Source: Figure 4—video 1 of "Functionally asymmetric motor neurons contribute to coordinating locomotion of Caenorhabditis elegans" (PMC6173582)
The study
The authors use optogenetics, behaviour tracking and calcium imaging to ask what the AS class of cholinergic motor neurons does in C. elegans locomotion. By the known wiring diagram, these ventral nerve cord neurons contact dorsal body wall muscle and the inhibitory VD neurons.

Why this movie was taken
It is the whole-set inhibition example. One worm crawls freely on an agar plate under a tracking microscope. Its AS neurons express ACR1, a light-gated chloride channel used to hyperpolarize neurons acutely; it needs the cofactor all-trans retinal (the caption does not state whether it was given). The image is greyscale, with no fluorescent reporter shown. About 20 s without blue light is followed by 470 nm light. A label, "Blue light on segments 3-11", with a worm diagram, marks illumination (the methods say segments 3–10 of 11). Light intensity is 1.8 mW/mm² in the caption but 70 µW/mm² in the methods. Playback is stated as 3x; no clock or scale bar is visible in the frames supplied.

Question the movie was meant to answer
Does the worm's movement or body posture differ before and during blue light on the AS neurons, and if so, how?

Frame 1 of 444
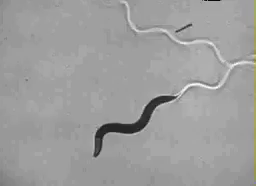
The crawling worm is a muscular tube driven by motor neurons of the ventral nerve cord. It lies on its side, so its bends are dorsoventral: muscle on one side shortens while the opposite side relaxes, and passing this alternation from head to tail pushes the animal forward. From other work, cholinergic B-type neurons chiefly drive forward crawling and A-type neurons backward crawling, while GABAergic D neurons relax the muscle opposite a contraction. AS neurons contact dorsal muscle and the VD cells, which inhibit ventral muscle, so their activity should favour dorsal contraction with ventral relaxation. Opening ACR1 with blue light should hyperpolarize them, testing whether the wave and the dorsoventral balance depend on them.

For now the undulatory circuit appears intact: the body holds smooth, alternating bends with no one-sided coil. The paler, blunter end is probably the head, where the pharynx lacks the dark intestine; the tapered tail meets a sinuous groove of similar waveform, so the worm has probably just crawled forward along it. The groove's fork may record an earlier reversal or turn. No illumination label is visible, consistent with the pre-light baseline. One frame cannot give speed, and I cannot tell dorsal from ventral here.

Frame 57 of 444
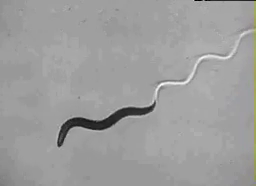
The ventral cord circuit is driving sustained forward crawling, which confirms the paler end as the head. The head swings to one side and then the other, completing about three full cycles over the interval. Each bend formed at the neck is then found farther back along the body, while the tail leaves a fresh groove behind it. Since the bends stay nearly fixed on the agar as the body slides through them, dorsal and ventral muscles are probably alternating in a head-to-tail sequence with little slip. From other work, B-type neurons drive this sequence, partly by sensing the bend just ahead of them, and D neurons keep the opposite side relaxed.

By the end, the mid-body bends are shallower and the path has turned slightly. With no illumination label visible, this is probably ordinary steering or variation in amplitude rather than AS inhibition. It also means that light effects must exceed this baseline variability.

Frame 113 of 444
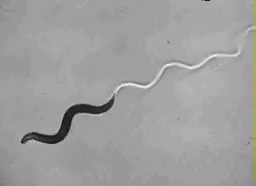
The locomotor circuit keeps driving uninterrupted forward crawling, with no pause, reversal or one-sided coil. The head completes about three more side-to-side cycles, and each neck bend ends up at the tail. Measured against a fixed mark on the agar, the worm advances slightly more than its body length and leaves about three new wavelengths of groove. Roughly one wavelength of travel per cycle means that muscle contraction is converted into forward thrust with little slip.

The shallow mid-body bends seen earlier have deepened again, which supports reading them as ordinary variation. Bends to both sides remain substantial, so dorsal and ventral drive are probably still roughly balanced, as expected if AS neurons are active, although this alone cannot isolate their contribution. Head motor neurons probably start each bend. Since the head lies outside the illuminated segments, comparing head swings with body bends will be informative later. No illumination label is readable, so this is probably still baseline.

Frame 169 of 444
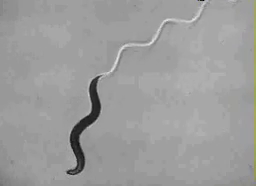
The forward-crawling circuit stays active while the worm steers through roughly 45 degrees toward one side, without pausing, reversing or coiling. The head completes about two and a half cycles, at about 22 frames each, slightly slower than the 19 or so at the start. Midway, a swing away from the turn is cut short, lasting about 8 frames instead of 10, and the next swing carries the head unusually far off the old path toward the side of the turn. That bend is then found at the mid-body and finally near the tail, about one and a half head cycles later, while the rest of the body follows the new heading.

Because the turn begins at the head and spreads backward, its source is probably a bias in head and neck motor output, which the ventral cord neurons relay to the body. In other work, head motor neurons such as SMDD control steering during forward crawling (PMC6010301). AS inhibition explains this poorly: bends still alternate to both sides along the trunk, and no illumination label is visible. A lasting curve in the path alone therefore cannot be taken as a light effect.

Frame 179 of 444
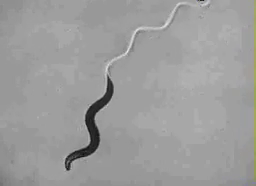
The head motor circuit switches sides here, and this frame-by-frame view shows how one bend is handed to the trunk. At first the head is curled to one side. It straightens over the first half of the interval, then its tip bends the opposite way, about half a cycle in all and in keeping with the earlier rhythm. As the tip reverses, the previous bend persists just behind the neck, so the head and anterior trunk are contracting on opposite sides at once. Probably head motor neurons trigger the switch while B-type neurons, sensing curvature ahead of them, maintain and pass on the older bend.

Relative to the groove, the trunk bends hardly shift on the agar while the body slides forward through them and the tail leaves new track. Muscle alternation is therefore still being converted into thrust efficiently. Neither side dominates, and no illumination label is visible, so I see no sign of AS inhibition yet.

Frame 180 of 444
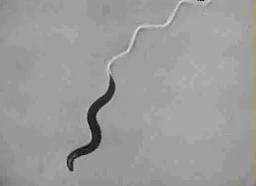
The head motor circuit is carrying on with the bend it has just begun. Over this single frame the head tip advances slightly and curls a little further toward its new side, while the neck and trunk bends keep their shape. Measured against the agar, head and tail both move forward by only about 1 to 2% of body length, so the wider shift of the scene is the tracking stage, not a lurch by the worm. The small change fits the slow rhythm already seen, now about 22 frames per head cycle, in which muscle tension in each trunk segment probably changes little between neighbouring frames.

Trunk bends to both sides persist, with no pause, stiffening or one-sided shortening, and no illumination label is visible. Dorsal and ventral muscle drive is therefore probably unchanged. This serves as a close pre-light reference, but one frame step cannot by itself exclude a slowly developing AS effect.

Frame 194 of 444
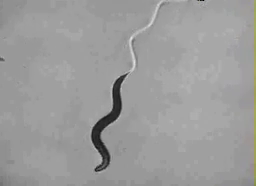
The head motor circuit completes one half-cycle and starts the next. The bend just beginning at the tip deepens until the head points fully to that side, and the tip then curls back the other way about 11 frames after the last switch. A full cycle now takes about 23 frames, a little slower than the 19 or so at the start.

The trunk muscle meanwhile takes up the older bend: the curve that was at the neck now sits about a third of the way back, and the rearmost bend has passed off the tail into fresh groove. The worm advances roughly a fifth of its length, somewhat less than at its earlier pace, and the bends again stay nearly fixed on the agar. This fits B-type neurons relaying curvature backward, although the movie cannot show their activity.

The posterior bends become somewhat shallower, but similar flattening occurred earlier. With both sides still alternating and no illumination label visible, neither the flattening nor the slower rhythm can come from AS inhibition.

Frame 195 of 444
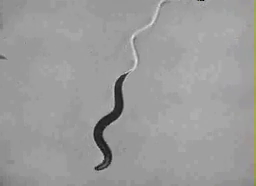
The forward-crawling circuit changes almost nothing in this single step. The head motor neurons probably keep driving the side they have just switched to, since the head tip pushes a little further toward that side while the curves of the neck, mid-body and posterior trunk keep their shape. Judged against the agar, head and tail each advance by no more than about 1 to 2% of body length, and the mid-body bend stays at nearly the same place as the body slides through it. The rest of the shift comes from the tracking stage.

This fits the pace already seen, in which the head needs about 11 frames or more per half-cycle, so neighbouring frames should differ little. The trunk still bends to both sides, with no stall, stiffening or one-sided shortening, and no illumination label is readable. I see no sign of AS inhibition, although a slow effect could not show in one step.

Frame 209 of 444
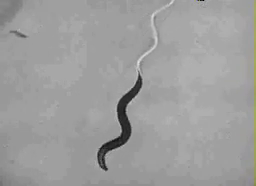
The head motor circuit finishes one swing and begins the next while the trunk keeps relaying the older bends. The head curls further to the side it had just chosen, is hooked most sharply about two frames in, and extends as the body slides forward. Its tip then reverses at about the middle of the interval and curls fully to the opposite side by the end. The finished swing lasted about 14 frames, against about 10 early on.

The deep curl is not lost when the head reverses: it persists as the bend behind the neck. Measured against the agar, head and tail each advance roughly a fifth of body length, as in the previous comparable interval, about a quarter slower than at the start. The crawl is therefore already slowing mildly without light, and a light effect must exceed this drift. The trunk bends stay nearly in place, the posterior trunk still curves clearly, and bends to both sides persist. With no illumination label readable, AS output is probably still unperturbed, though its activity is not measured here.

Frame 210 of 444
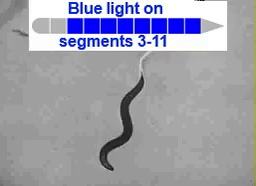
Blue light is now marked on, so ACR1 in the AS neurons should be opening and hyperpolarizing them, but the muscle wave has not visibly responded. The head curls slightly further to its current side. Head and tail each advance by only about 3 to 4% of body length, and the trunk still bends to both sides, with no stall, stiffening or coil.

If about 20 s of baseline spans the preceding 209 frames, one step is roughly 0.1 s. The channel could act within that time, but muscle tension already present and the curved body would probably take longer to change. The present posture is therefore largely inherited from before the light.

The diagram leaves two anterior segments and the tail tip unlit, matching segments 3–10 in the methods. The head motor circuit should thus escape direct illumination. If AS output matters, I would expect weaker dorsal drive and, through less active VD neurons, stronger ventral contraction in the trunk.

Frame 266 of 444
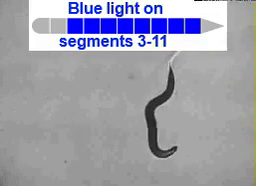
The ventral cord circuit stops passing bends backward under blue light, and forward crawling stalls although the trunk stays curved. For roughly the first 20 frames the wave still travels: the former neck bend reaches mid-body and the worm advances about a fifth of its length. From about frame 229–238, that bend and the one behind it barely shift along the body, and the whole worm gains only about 7% of body length over the remaining 36 frames.

The head keeps swinging through the stall: it bends to one side near frame 218, weakly to the other near 231, back near 243, and from 261 it hooks sharply to the opposite side. Each of these bends fades in the front half of the body, leaving the anterior trunk long and fairly straight. Head motor neurons are probably still working, but their bends no longer reach the trunk. Lost AS drive to dorsal muscle and VD cells may block that relay. The retained curves may reflect remaining muscle tone or passive posture.

The mid-body and head now curve toward the same side, but without identifying ventral I cannot confirm the predicted bias. A spontaneous pause remains possible; innate blue-light avoidance usually speeds worms up instead (PMC12135013).

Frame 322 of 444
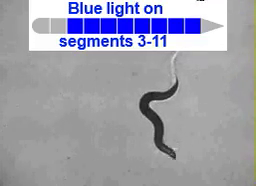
Under blue light the trunk muscle is still developing force, but not as a travelling wave. The mid-body bend tightens steadily, turning the body through about 135 degrees by the end against about 70 at the start, while the anterior trunk in front of it gains an opposite curve. This bend shifts only slightly toward the tail. The tail is drawn forward by roughly a tenth of body length while the front stays almost in place, so contraction folds the animal rather than propelling it.

The mid-body muscle probably shortens on one side without timely relaxation. That fits loss of AS drive to dorsal muscle and VD cells, if the concave side is ventral, which I cannot confirm. The opposite anterior curve offsets much of the fold, so the trunk as a whole is not yet curled to one side. Progressive tightening argues against a simple motionless pause.

The head, which was still swinging shortly before, now holds its hook for about 50 frames, against a half-cycle of about 11, and unbends only between frames 318 and 322. The hook lies forward of most of the lit trunk, so its arrest probably reflects lost trunk feedback or stray light reaching anterior AS cells.

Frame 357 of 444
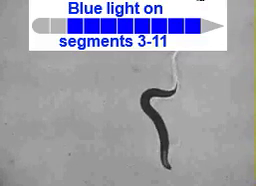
Under blue light the head motor circuit becomes active again, but the trunk does not pass its bends backward. The head tip swings from side to side about two and a half times over 35 frames, roughly 12–13 frames per cycle. That is nearly twice as fast as the 22–24 frames just before light, and most swings are smaller. Each swing fades in the front third, around the edge of the lit segments, and none becomes a new mid-body bend. The anterior trunk stays long and only gently curved.

The mid-body bend stays sharp but stops tightening, at about 135 degrees. It is almost fixed on the agar as the tail creeps forward by less than a tenth of body length, against roughly half a length expected at the pre-light pace. Some force therefore still slides the body through this bend.

Head rhythm without propagation argues against a whole-animal pause and supports failed relay along the trunk, probably from lost AS drive to dorsal muscle and VD cells. The fast, shallow swings suggest the head oscillates on its own, perhaps freed from the load of the trunk wave. In other work, interrupting neck motor coupling also lets head and tail undulate at different frequencies (PMC5780042).

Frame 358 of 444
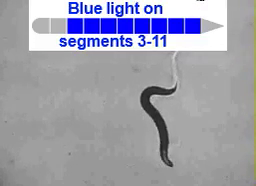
The head motor circuit continues its current swing under blue light while the trunk muscle holds its posture. In this single step the head tip curls slightly further toward the side on which the mid-body bend is concave. Behind it, the long anterior trunk and the sharp mid-body bend keep nearly the same shape, and the tail stays at the same part of its groove. Most of the worm's small common shift is probably stage movement, because the background marks do not move consistently enough to show real crawling.

The persistent bend fits trunk muscle that is not being relaxed and re-contracted in sequence, probably because hyperpolarized AS neurons no longer drive dorsal muscle and VD cells. One step is weak evidence, though, since neighbouring frames also differed little before the light. Whether this head bend enters the lit trunk, or fades near its front edge like the recent swings, can only be judged over the next half-cycle, about six frames at the head's current pace.

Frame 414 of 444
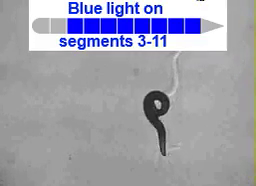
Under sustained blue light, the posterior trunk now contracts so one-sidedly that the worm coils. The tail leaves its groove by about frame 370, swings inward and closes a loop against the mid-body by 386, on the concave side of the existing bend. The loop then persists for nearly 30 frames, longer than a full pre-light cycle, so this is not a passing bend.

This is the strong one-sided contraction expected if hyperpolarized AS neurons fail to excite dorsal muscle and VD cells, leaving ventral muscle both unopposed and less inhibited. In other work, reduced output from GABA neurons onto ventral muscle helps tighten the ventral turn of an escape (PMC3614513). The concave side is therefore probably ventral, though no landmark confirms it. Untreated worms also make deep turns (PMC5030097), so a coil alone does not prove AS loss.

The unlit head still alternates between hooked and straighter postures, with its strongest hooks toward the coil's inner side, but none becomes a travelling trunk bend. Against the agar, the loop hardly moves while the head ends more than a tenth of body length closer to it, so muscle force reshapes the animal without propelling it. The earlier halt in tightening was only temporary, and a simple pause now looks unlikely.

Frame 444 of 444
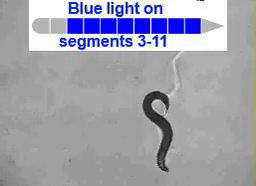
Under continuing blue light, one-sided contraction spreads until the whole worm is coiled, then partly releases. The head curls toward the coil's inner side by frame 420 and is wrapped around the ring from about 422 to 430. It re-emerges by 432 and extends with an opposite bend by 438. By the end, that bend lies about a third of the way back, the head tip curls the other way, and the tail loop has opened.

The full coil fits excess ventral contraction from lost AS drive to dorsal muscle and VD cells, though the ventral side remains unconfirmed. The head's own motor neurons probably closed it. The opposite bend reaching the anterior trunk means that relay is impaired rather than abolished. Incomplete silencing, mistargeted light during coiling or residual B-type drive could explain the release. ACR1 desensitization is less likely, since related channels kept worms immobile for hours under light (PMC6536681).

The head gains only about a seventh of body length, roughly regaining the ground it lost while coiling, so normal crawling has not resumed. AS inhibition thus accompanies stalled waves and one-sided coiling in this worm; controls must exclude light alone.

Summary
Crawling depends on motor neurons contracting dorsal and ventral muscle alternately and passing each bend from head to tail. AS neurons excite dorsal muscle and VD cells, which inhibit ventral muscle. Times below assume that 209 baseline frames span 20 s (about 0.1 s per frame).

Before light (frames 1–209, 0–20 s), the worm crawled forward continuously. Bends travelled to the tail with little slip, and one turn began at the head. Its head cycle lengthened from about 19 to 23 frames (1.8 to 2.2 s) and it slowed by about a quarter, so some slowing preceded the light. The light label appears at frame 210. The wave continued for about 2 s, then stalled by frames 229–238 while the head kept swinging. From frame 261 to 318 the head held a hook, and the mid-body bend sharpened from about 70 to 135 degrees by frame 322 (about 31 s). Head swings then resumed, fast and shallow, but faded near the lit trunk. The tail left its groove by 370 and closed a loop by 386 (about 37 s), and the whole worm coiled at 422–430 (about 40–41 s). By 444 (about 42 s), the coil had partly opened.

ACR1 probably removed AS drive, leaving ventral muscle insufficiently opposed and inhibited. Neuronal activity was not imaged.

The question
Yes, both differ. Before light, the worm crawls steadily with alternating bends (frames 1, 179 and 209). Under light, forward travel nearly stops within about 3 s (frames 229–238), far more than the earlier slowing; the mid-body folds (322), and the body coils one-sidedly (386–430). Some bending returns by 444, but not normal crawling.

The movie answers clearly for this worm's behaviour, but only partly for cause. The concave side is probably ventral, but no vulva or other landmark confirms it. This is one animal, with no retinal-free or light-alone control shown and no recovery after light. Innate blue-light avoidance usually speeds worms up (PMC12135013), so it is an unlikely explanation. In a companion movie from the same study, a worm lit only on posterior segments 9–10 kept passing waves backward for over 10 s, so blue light on the body does not by itself always stop crawling. In other work, worms carrying related channels without retinal were not paralysed by light (PMC6536681).

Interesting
1. The head rhythm ran apart from the trunk. The head kept swinging after the wave stalled, held a hook for about 58 frames (5.5 s), then swung about every 12–13 frames, nearly twice as fast as just before light. The head circuit may normally be slowed by trunk load or feedback and can oscillate without it. Sure of the pattern, unsure of the cause. Test: image head motor neuron calcium while silencing AS cells, varying the anterior edge of the light.

2. Coiling developed slowly and grew from an existing bend. The stall took about 2–3 s, the tail loop about 16–17 s, and until about frame 322 an opposite anterior curve offset much of the fold. Ventral tension may build up, or the posture at light onset may set where folding starts. Sure of the sequence, unsure of the mechanism. Test: trigger light at defined wave phases, with ventral landmarks scored and dorsal and ventral muscle calcium imaged.

3. The coil partly released under continuing light (432–444). Mistargeted light on a coiled body, incomplete silencing or remaining B-type drive could explain it; ACR1 desensitization is less likely, since related channels kept worms immobile for hours (PMC6536681). Low confidence, as it occurred once. Test: whole-field illumination, longer recordings and AS voltage or calcium measurements.

